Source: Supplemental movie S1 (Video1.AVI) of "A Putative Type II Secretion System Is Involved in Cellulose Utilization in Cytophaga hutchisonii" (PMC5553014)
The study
The authors disrupt three genes (chu_3195, chu_3198, chu_3199) of a putative type II secretion system in this cellulose-degrading soil bacterium, and test growth on different carbon sources, enzyme activities, outer membrane proteins, adhesion to cellulose and cell motility.

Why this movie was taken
It is the wild-type (strain ATCC 33406) reference for three matching movies of the mutants. Cells harvested from glucose culture were diluted in MMC buffer to about 10^6 cells/ml; 5 µl was put on a glass slide, overlaid with about 200 µl of 1% methylcellulose, a viscous medium used to minimise random Brownian motion, and left for 1 h at room temperature. Inverted phase contrast microscopy, single greyscale panel, no fluorescent marker. Images were recorded every 1 s (61 frames in the file) and exported at 7 frames/s. No clock or scale bar is visible.

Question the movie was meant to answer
What do individual wild-type cells do in this medium; do they change position or orientation, and if so how and how fast?

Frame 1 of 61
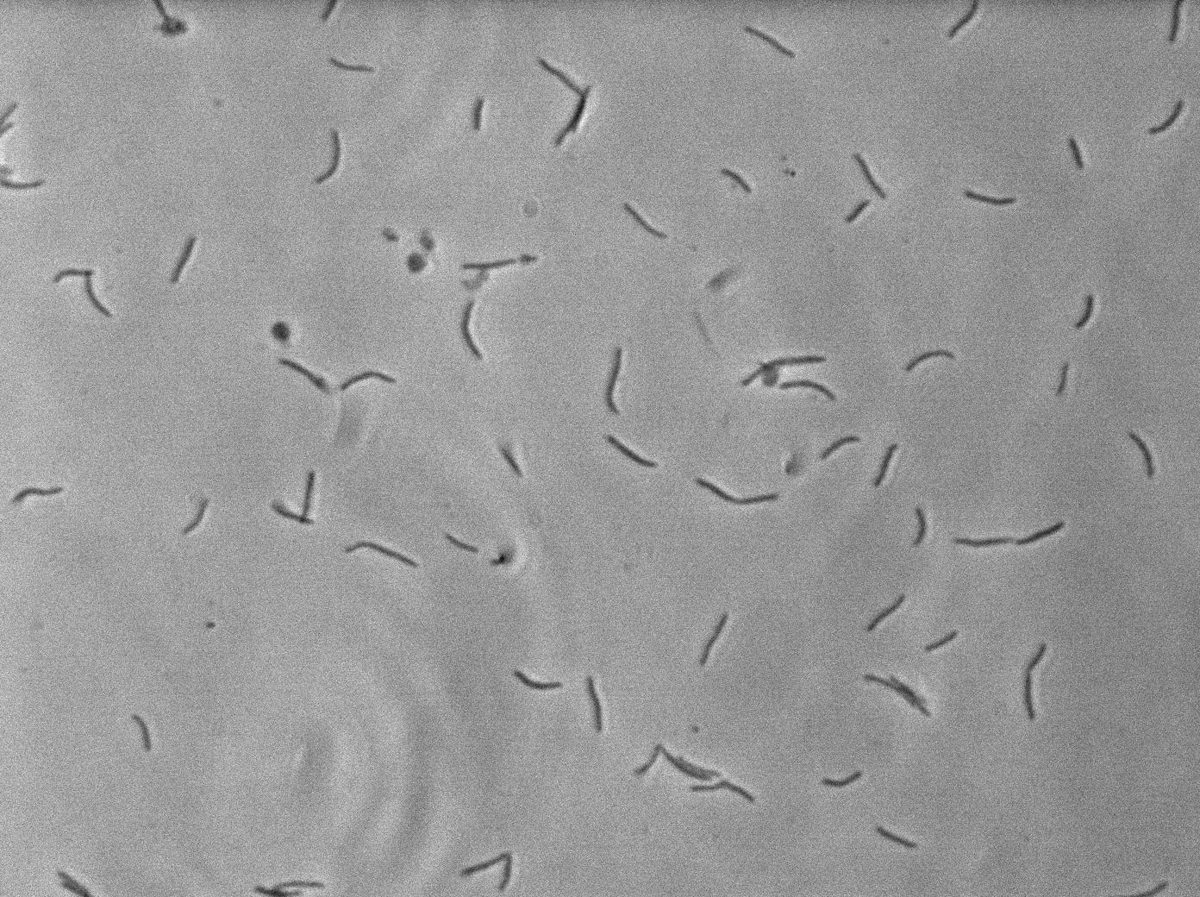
These are wild-type *Cytophaga hutchinsonii*, slender, flexible Gram-negative rods that digest cellulose in close contact with the fibre. The species has no flagella and is known to glide over surfaces, glass included; cells lacking SprA or SprT, parts of its type IX secretion system, lose gliding on glass (PMC7906972). In the related *Flavobacterium johnsoniae*, the proton gradient powers motors that carry surface adhesins along the cell, and an adhesin gripping the substrate is proposed to push the cell forward (PMC8986121). How a type II system would join in is open; proteins it sends to or across the outer membrane could affect grip or movement.

The movie sets the wild-type baseline. Methylcellulose damps Brownian motion, so travel that keeps one direction along the long axis would point to active movement, and shared drift of all cells to flow. Turning about one held pole alone would decide little, because a tethered cell also wobbles.

Most cells lie singly, in focus along their whole length and pointing in all directions, so they have settled near the glass without shared alignment. A few blurred rods are probably tilted or above the surface. Many cells are gently curved, and some meet end to end or in V shapes, which could be daughters still joined after division or chance contacts. One frame cannot show which cells are attached or moving.

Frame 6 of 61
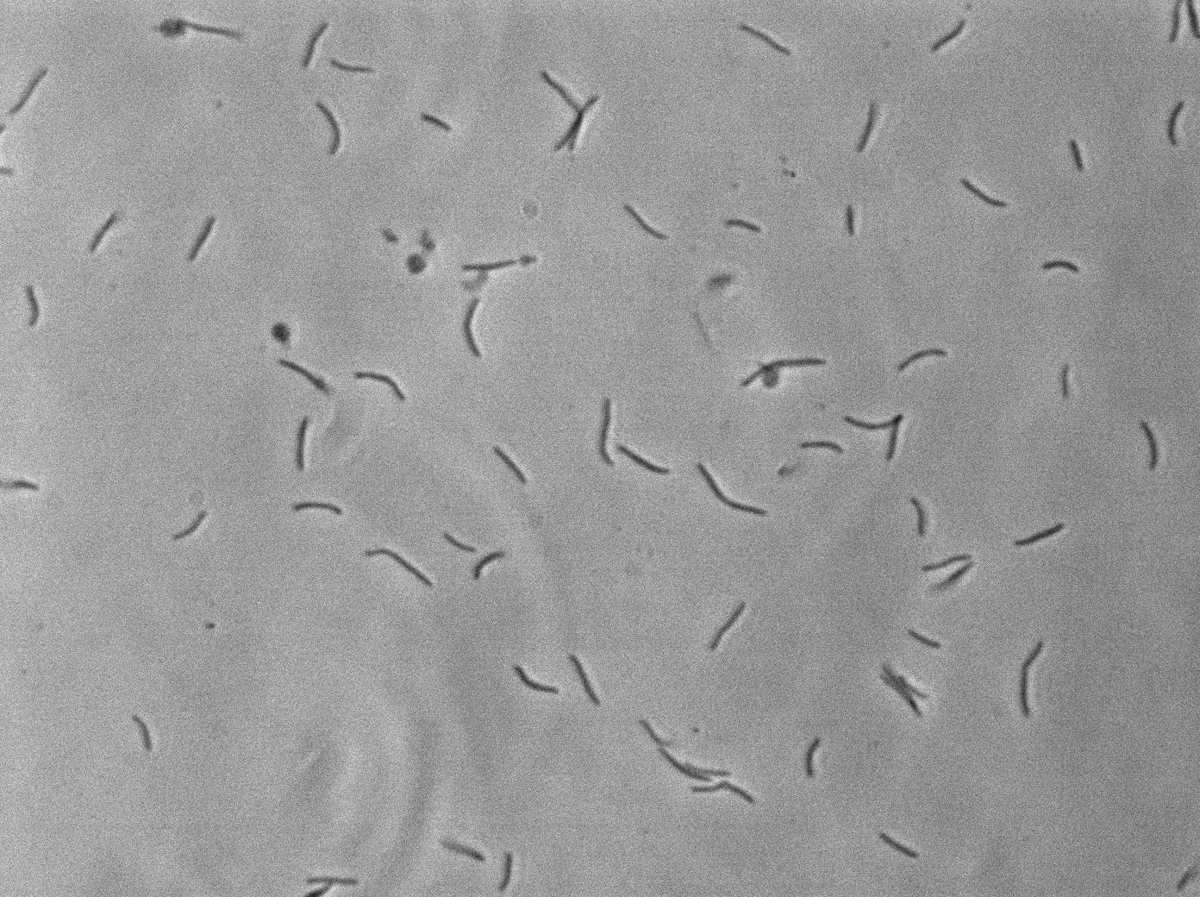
Many cells move, each on its own course and mainly along its own length. Within 5 s, some travel about one to one and a half body lengths along the long axis, including the curved cell that leaves the debris-bearing cell, until one pole meets a neighbour and forms a V. Others turn: a short curved cell rotates steadily by about 100°, and a long bent cell swings upright, then partly back. Several cells and the debris hardly move, so flow or stage drift cannot explain this.

Movement along the cell is four to five times larger each second than movement sideways. A rod jittering freely in plain fluid would show a much smaller difference, so this fits gliding, probably by adhesins gripping the glass. Yet moving cells reverse from one second to the next about as often as they continue, so either gliding reverses within about a second or random motion is being guided along the axis. Neither adhesins nor motors are visible, and swinging needs no more than a hold near one pole. Cells that barely move may be stuck or pausing.

Several V-shaped pairs from the first frame have come apart, so these were probably brief contacts, though late daughter separation remains possible.

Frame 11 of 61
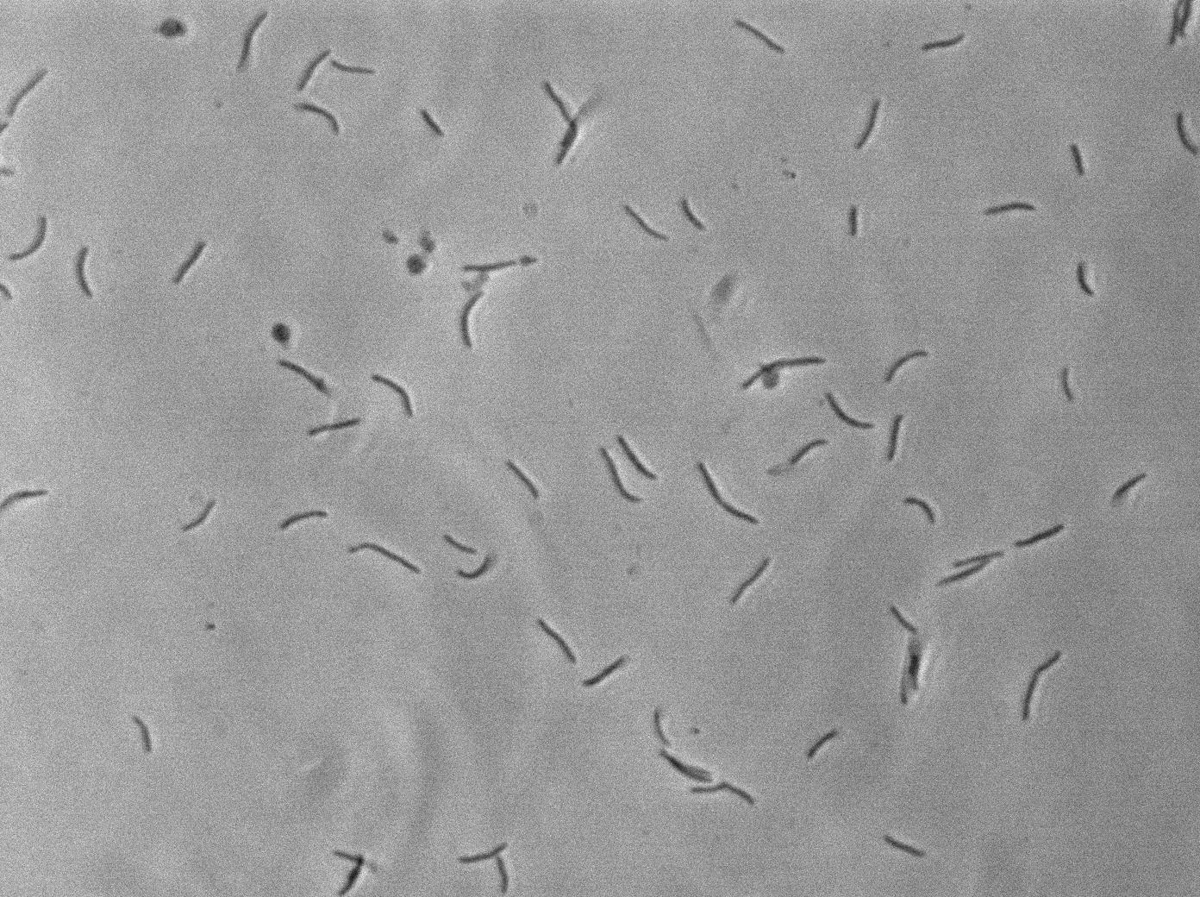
The cells keep shuttling along their length, with large steps between small ones. One straight rod makes most of its net advance, about two thirds of a body length along its axis, in a single second, then nearly stops. Immobile cells remain in place nearby, so this is not drift. Stop-and-go travel would fit adhesins gripping and releasing the glass, though a cell moving at random also takes an occasional large step.

A short rod now rears: it shrinks to a dark spot within a second, stays on end for about 2 s, then lies down again nearly where it was. It is probably held near one pole.

Contacts are mostly passing. Two separate cells meet, form a V and part within about 4 s, the shorter sliding past the other's pole and turning, which strengthens the chance-contact reading. Elsewhere, a cell swings alongside its neighbour within 1 s and the pair stays nearly parallel. The cell beside the debris at the field's edge comes free and turns steeply, leaving the particle behind.

One arm of a crossed group blurs, so that cell has probably tilted off the glass while held elsewhere. A short curved cell reverses its bend, perhaps by rolling about its long axis, though flexing is possible too.

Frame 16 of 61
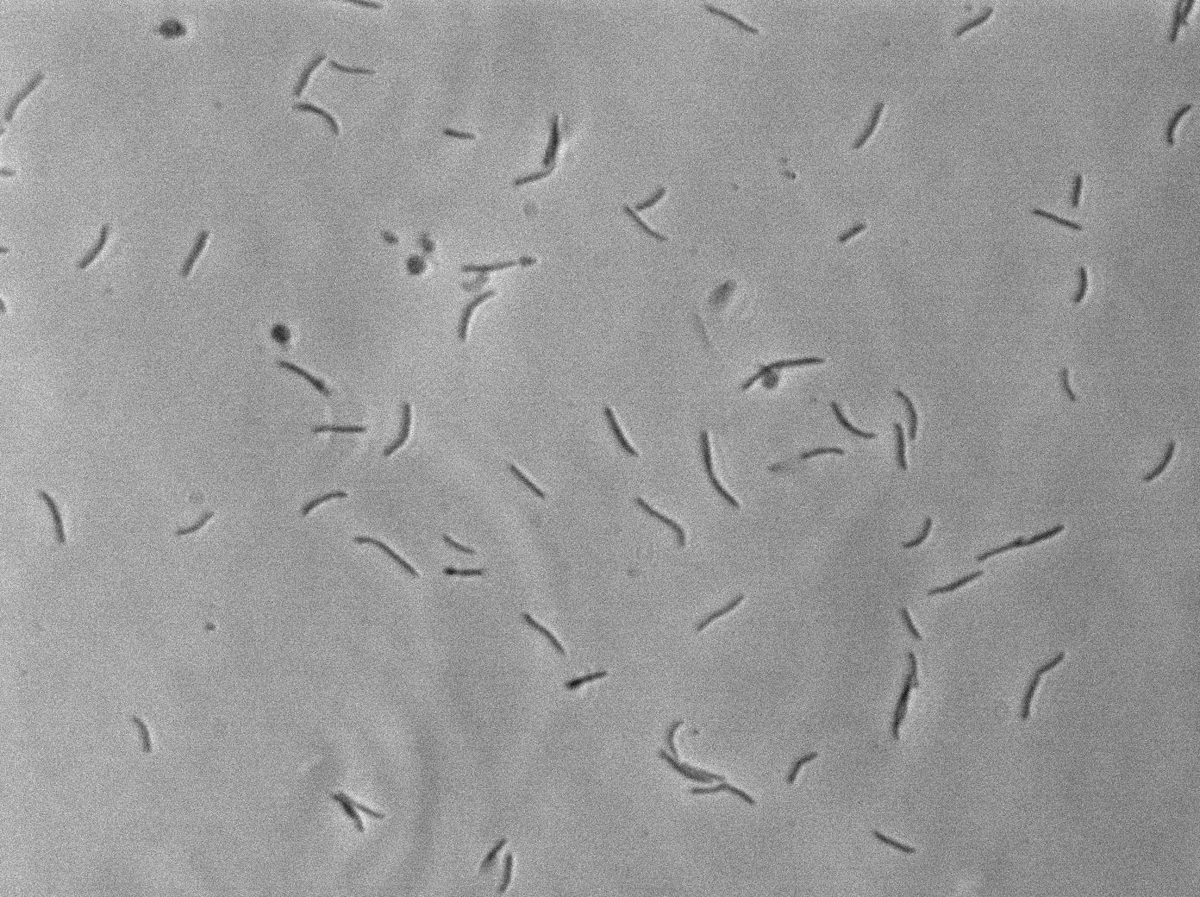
Wild-type cells keep moving along their own axes, and neighbours now move in opposite directions at the same time. The pair that had come to lie nearly parallel slides apart: one cell advances about a body length along its axis while its partner shifts a shorter way in the other direction. Most of this separation takes about 2 s, then both slow. Such opposed travel argues strongly against flow. It fits each cell gliding by its own adhesins, but independent random motion along each cell, or a push between the touching cells at the start, could do the same.

Not all travel comes in single steps: another rod keeps one direction for about 4 s, covers roughly four fifths of a body length and ends beside a short cell. A crossed pair shifts together by about a body length, so one cell may be carrying the other, or both may be gripping the glass.

Bent cells still turn, one by roughly a right angle while it advances, perhaps because its curved body steers it. Several cells, including those attached to debris, remain almost fixed.

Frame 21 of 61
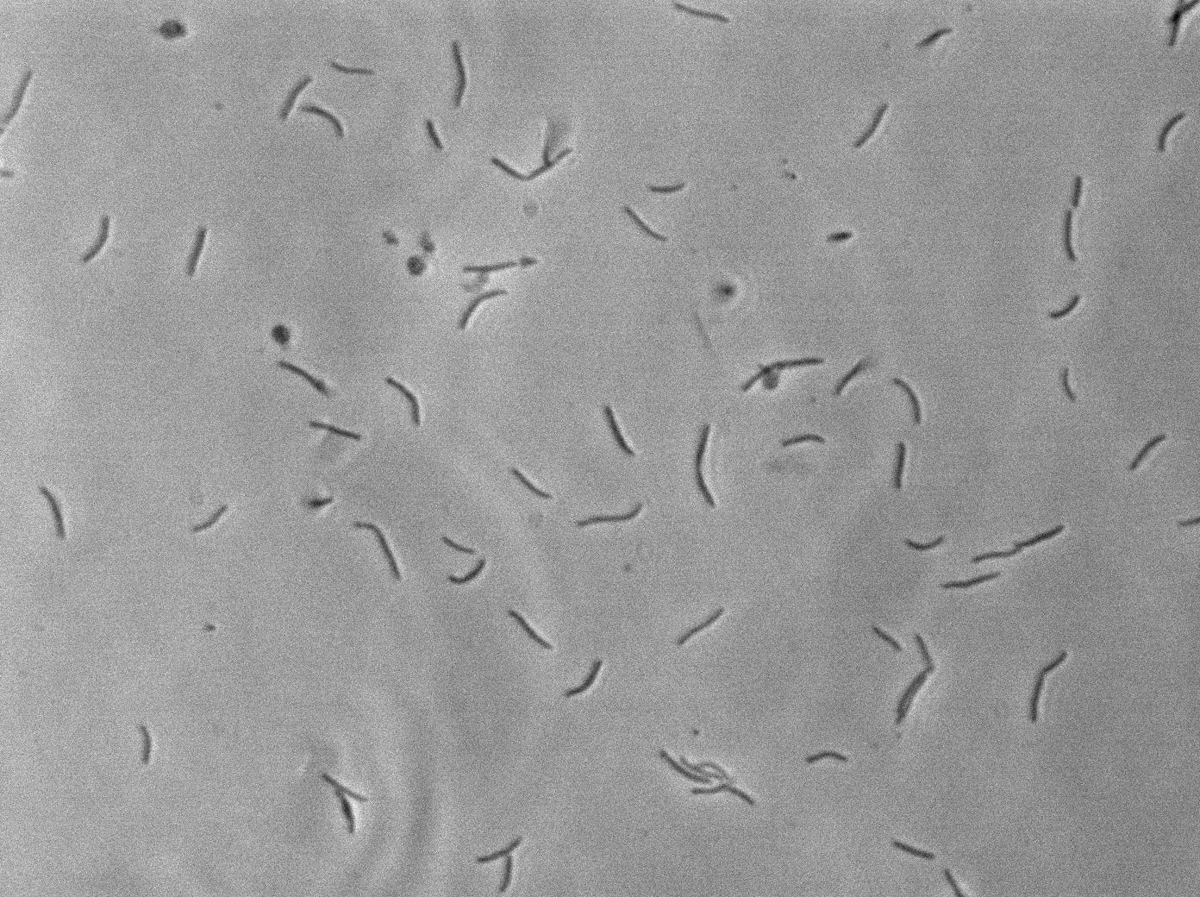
Wild-type cells keep moving, and this interval best shows how they hold on: several turn or tip while one part stays nearly in place. A short rod shrinks to a dark spot, standing on end for about 2 s, then partly lies down. A curved cell also tips up within about 1 s, so grip near a single pole probably acts as a hinge.

A long hooked cell turns from oblique to nearly horizontal, and its hook flips from one side to the other within the last second. The kept hook shape favours rolling about the long axis over flexing, perhaps because adhesins travel along a helical path, as in *F. johnsoniae*.

A cell entering the field glides more than a body length along a curving path, quickly at first, then slowly. Another swings steeply over about 4 s until it lies pole to pole with a neighbour, so end-to-end pairs need not be daughters. Debris-bound cells stay nearly fixed.

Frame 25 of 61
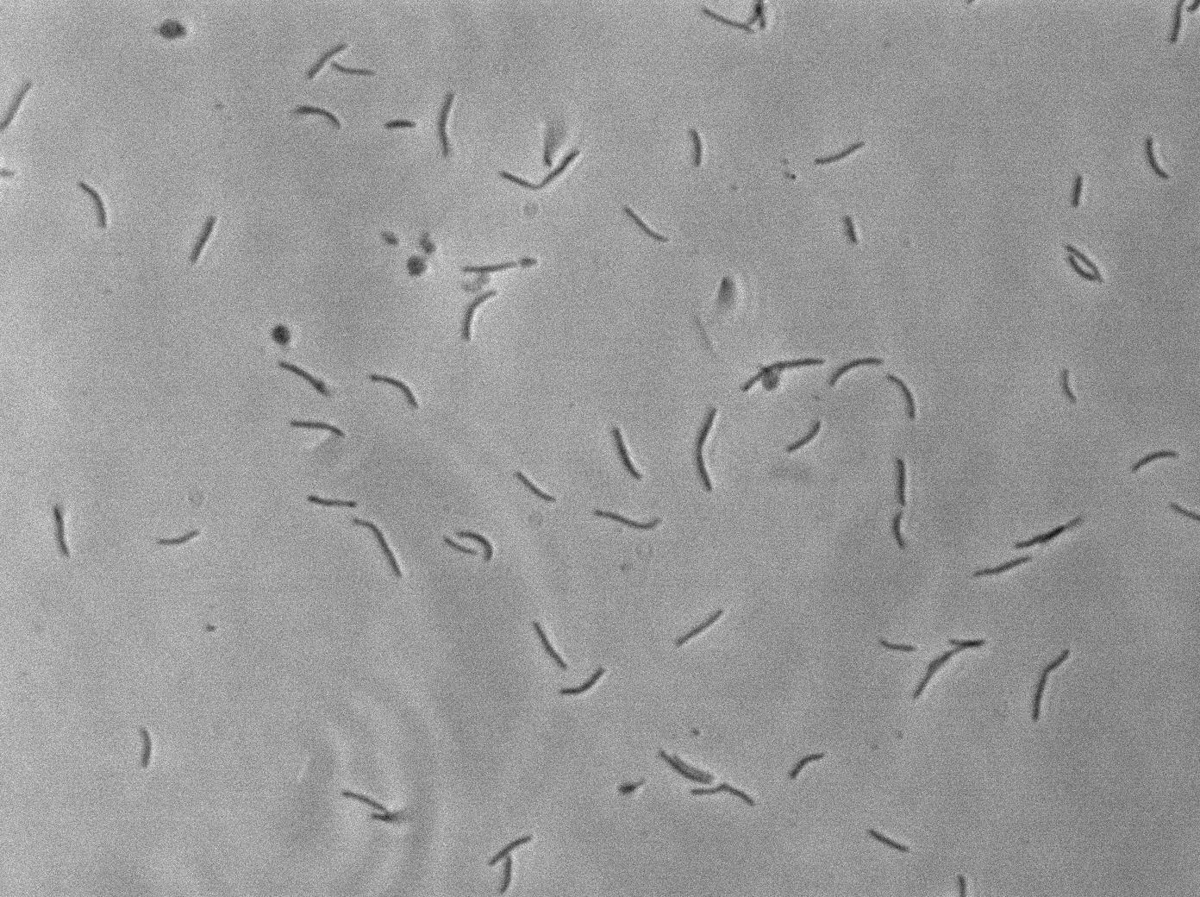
Wild-type cells now slide over one another as well as over the glass. In the tangled group, one strongly bowed cell arches over its neighbours for about 2 s with its ends against them, swings clear of the group's end by the third second, and a second later is a separate, foreshortened rod tipped off the surface, while the others stay put. A temporarily held end probably forced the bow. Adhesins pulling on neighbouring cells could drive the sliding, but a bent cell springing straight would also swing clear; either way, contact need not trap a cell.

A curved cell travels around a short neighbour's pole, from one side of it to the other in about 4 s, following an arc much like its own bend. This supports the earlier idea that body curvature steers movement, although pivoting may contribute.

A short rod stands on end for about a second, then lies down roughly crosswise to its first direction, so single-pole grip can also reorient a cell. Elsewhere, two separate cells close up side by side into a narrow loop. Debris-bound cells remain nearly fixed, again arguing against flow.

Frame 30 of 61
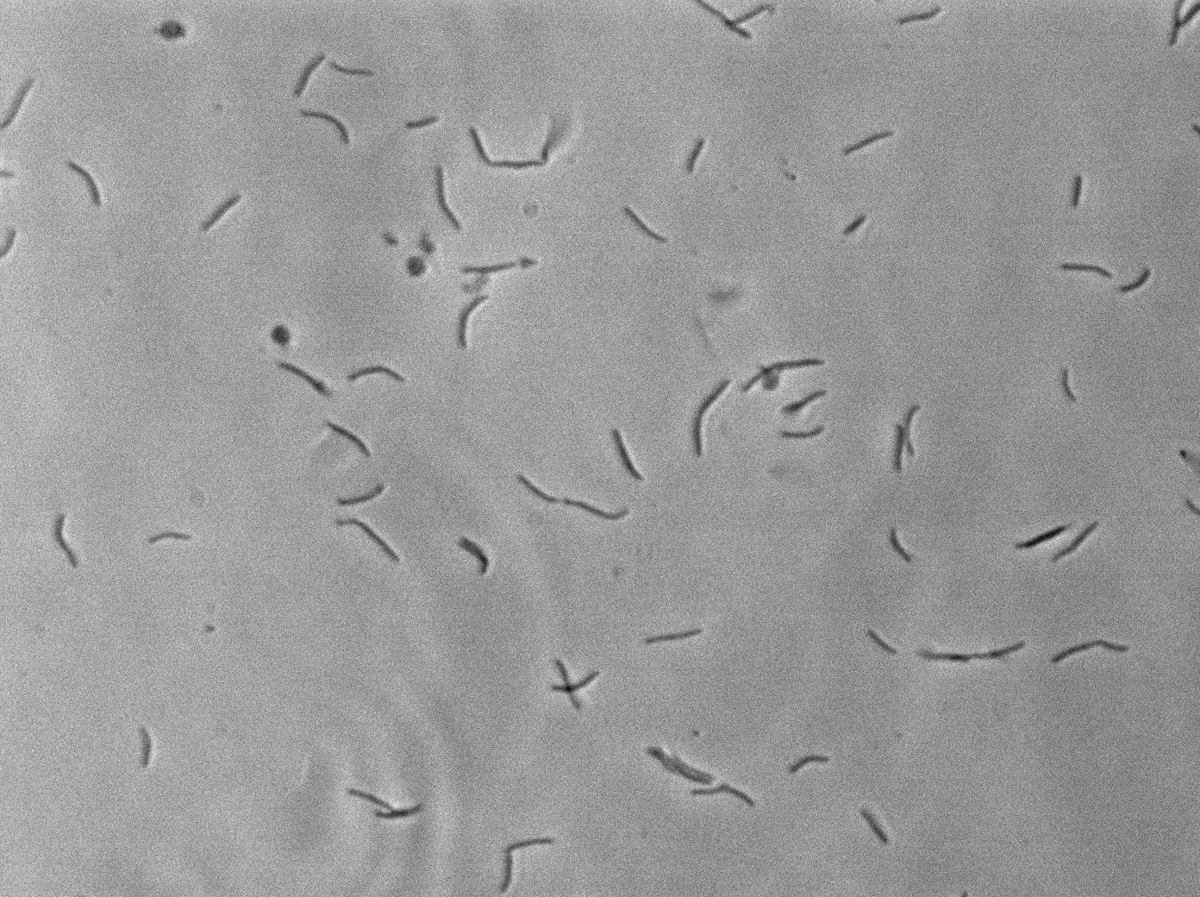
Wild-type cells reverse direction, and one rod shows it clearly at a neighbour. It meets a short curved cell, slides across it by about a third of its own length within a second, backs off over the next second, then crosses again while the neighbour stays roughly in place. Gliding driven by competing adhesins pulling opposite ways along the body would switch like this, without a fixed leading pole. Elastic recoil, or random motion guided along the cell's length, would look the same; across the field, reversals of sizeable steps are at least as frequent as repeats in this interval.

Contacts remain reversible. The tipped cell that left the tangled group lies down, reaches the group's end and lines up with it, rears for about a second, then settles against it, so a cell can leave a neighbour's surface and regain it. The narrow loop beside the field's edge opens as its cells slide past one another and separate pole to pole. Elsewhere a curved cell slides alongside a straight rod.

A long bent cell also swings from steep to nearly horizontal, mostly within about 3 s. Several other cells, including the debris-bound ones, hardly move.

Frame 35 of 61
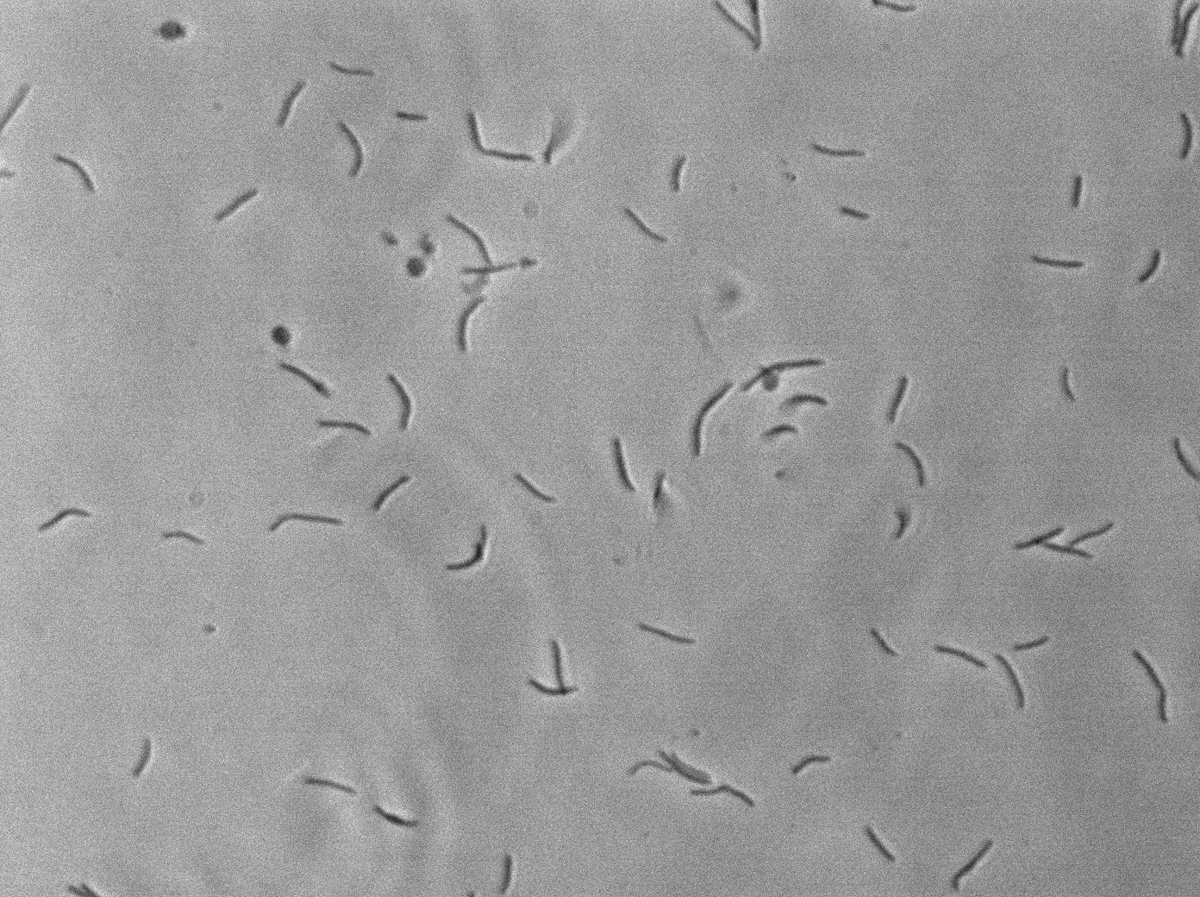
Wild-type cells break up much of their earlier clustering as neighbours move on separate courses. A three-cell chain comes apart within about 4 s as its middle member swings away, leaving three separate rods; this favours chance alignment over an undivided filament. A compact, dark cell opens into two cells that cross and then form an L, so it was a stacked pair. A side-by-side pair slides lengthwise to pole-to-pole contact, then parts.

One member of an end-to-end pair leaves its stationary partner, swings steadily from nearly horizontal to upright in about 4 s, then tips off the glass, again fitting a grip that shrinks toward one pole.

A curved cell turns steeply, returns within the next second, and later turns again. Turning is therefore reversible like travel; shifting adhesin pulls could do this, and so could random swinging about a hold near one end. Another cell advances until its pole meets a debris-bound rod, which does not move.

